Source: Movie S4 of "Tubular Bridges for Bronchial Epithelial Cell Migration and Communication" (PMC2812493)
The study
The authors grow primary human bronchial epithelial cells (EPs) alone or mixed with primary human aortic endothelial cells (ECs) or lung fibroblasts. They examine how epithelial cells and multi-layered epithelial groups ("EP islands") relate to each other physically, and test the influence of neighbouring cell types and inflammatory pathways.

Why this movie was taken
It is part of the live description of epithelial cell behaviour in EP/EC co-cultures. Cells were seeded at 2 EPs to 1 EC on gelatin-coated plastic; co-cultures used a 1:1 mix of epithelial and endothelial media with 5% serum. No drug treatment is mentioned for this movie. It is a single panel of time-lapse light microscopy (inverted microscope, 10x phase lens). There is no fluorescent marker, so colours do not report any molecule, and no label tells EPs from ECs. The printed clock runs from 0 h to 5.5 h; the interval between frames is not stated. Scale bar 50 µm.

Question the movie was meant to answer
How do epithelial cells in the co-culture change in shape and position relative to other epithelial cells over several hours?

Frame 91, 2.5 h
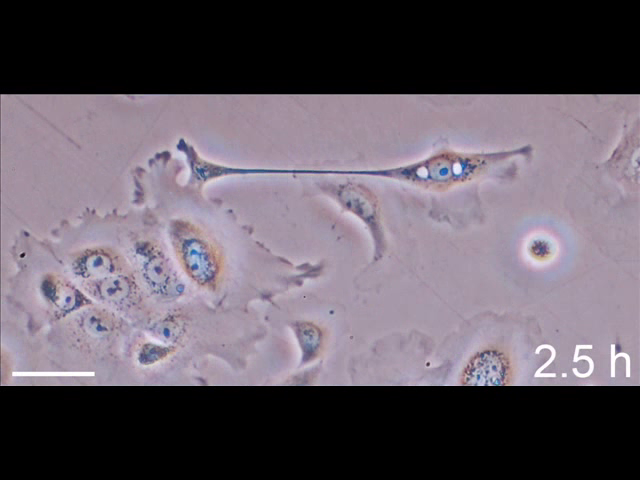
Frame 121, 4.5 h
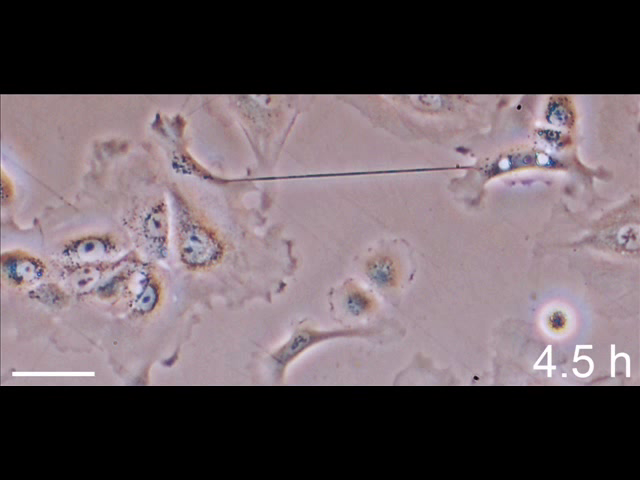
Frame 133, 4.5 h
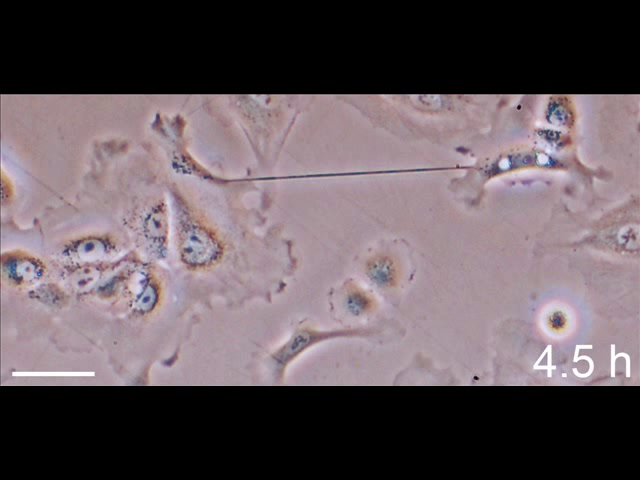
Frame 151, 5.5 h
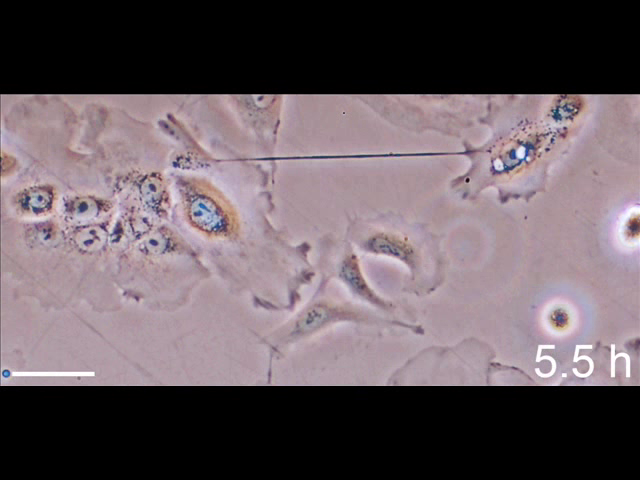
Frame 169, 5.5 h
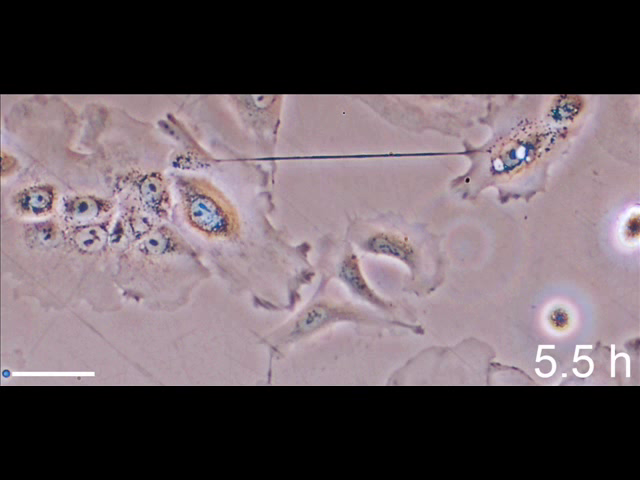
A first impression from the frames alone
The strand moves sideways as a straight line, so it is probably suspended above the plastic. Between 2.5 and 4.5 h the view shifted by nearly 40 µm, judged from the scratches on the plastic, yet the strand keeps almost the same place in the view. Relative to the dish, it therefore moved roughly 40 µm across its own axis. It stayed straight, with no kink or side attachment visible. A strand gripping gelatin along its length should bend or leave pinned points. This suggests a cable held only at its ends and free of the substrate, which differs from an ordinary trailing tail. The two hours in between are unseen, so release and re-attachment cannot be excluded.

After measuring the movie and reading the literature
Cell bridge slides sideways, probably hanging free
In one movie a thin strand joining two lung epithelial cells shifted about 36 µm sideways over the dish and stayed straight, as a cable held only at its ends would, and the source paper already shows that such bridges hover above the surface.

What could not be tested comes first. The claim that the strand hangs above the plastic needs its height, by confocal z or reflection imaging. A phase-contrast movie cannot give that. Movie S4 is also only six stills, and the claim rests on one strand and one step, 2.5 to 4.5 h, with the motion itself unseen.

What is seen is solid. In dish coordinates set by a scratch, the view moved (-3,+64) px between 2.5 and 4.5 h, and a second scratch agrees by eye. A whole-background correlation disagreed, at +47 px; it does not align the scratch, and would still leave about 25 µm of motion. With the scratch, the strand moved 33–42 µm across its axis and stayed straight to 0.11–0.17 µm rms over 101–152 µm. A synthetic control shows that a mid-span pin of about 0.6 µm would have been detected. The vacuoles at one end moved 44–45 µm and the foot granules about 40 µm in the same direction, so the strand was carried by its ends. It also crosses another cell's processes without deflection.

The behaviour repeats in 3 of the 5 other movies opened. In S5 the strand is straight in 11 of 11 stills while stepping sideways by up to 16.7 µm and reversing. In S6 its height ranges over 37 µm with the dish fixed within one pixel. In S1 the shift is smaller, roughly 10 µm. S2 and S3 were not registered. The bridge in S3 bends near its right end where it meets other cells, so straight, end-only support is not a rule for every bridge. Release and re-attachment in the unseen gap, or frictionless sliding on the plastic, remain possible for S4.

The reading is already the paper's. Its text says the bridges 'hovered above the underlying substratum', Fig 1L shows a gap under one bridge, and Fig 4A reports endothelial cells growing underneath another. Figs 6, S2 and S11 add other examples but no height. Retinal epithelial nanotubes are likewise unattached and stay straight as cells migrate (PMC3310865).

What is left as new is small: a measured sideways sweep of one bridge while it is forming. The observation is confirmed, the interpretation is supported but inferred for this strand, and the finding is in the source paper.

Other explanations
1) Strand resting or sliding on the plastic with negligible adhesion: phase contrast cannot separate this from hovering by a micron or so; about 7%.
2) Attached tail that released, straightened and re-settled during the unseen 2 h: about 6%. S5, straight in 11 of 11 stills with small reversing steps, argues against it but is a different strand.
3) Registration or crop artefact: about 1%; even the rejected +47 px shift leaves about 25 µm.
4) A new strand at the new place: about 1%; the same vacuolated body and granular foot are at its ends.

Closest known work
Nearest: PMC2812493 (source, opened). Same structures, hovering shown in Fig 1L; it does not track sideways motion in S4. PMC3310865 (opened, passages): ARPE-19 nanotubes are not attached to the substratum and 'maintained straight configuration during the cell migration'; thinner (50–300 nm) and F-actin only. PMC5455910 (opened, passages): nanotubes hover on flat film and anchor at raised micropillars. PMC4215694 and PMC3302868 (search abstracts only): mesothelioma nanotubes called non-adherent. Left as new: only the measured sideways sweep of a forming bridge.

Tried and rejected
Whole-background correlation as dish registration (+47 px): does not align the scratches. Templates on fainter scratches: r about 0.2–0.3 and inconsistent, not used. An apparent 2.4 deg kink in S6 was the trace jumping onto a dish scratch; refitted pieces are collinear within 0.1 deg at the 5 h still and 0.3 deg at the 6 h still. A bright-blob count at 4.5 h also picked up two extra blobs at the cell edge; I used the two that match the vacuole pair.

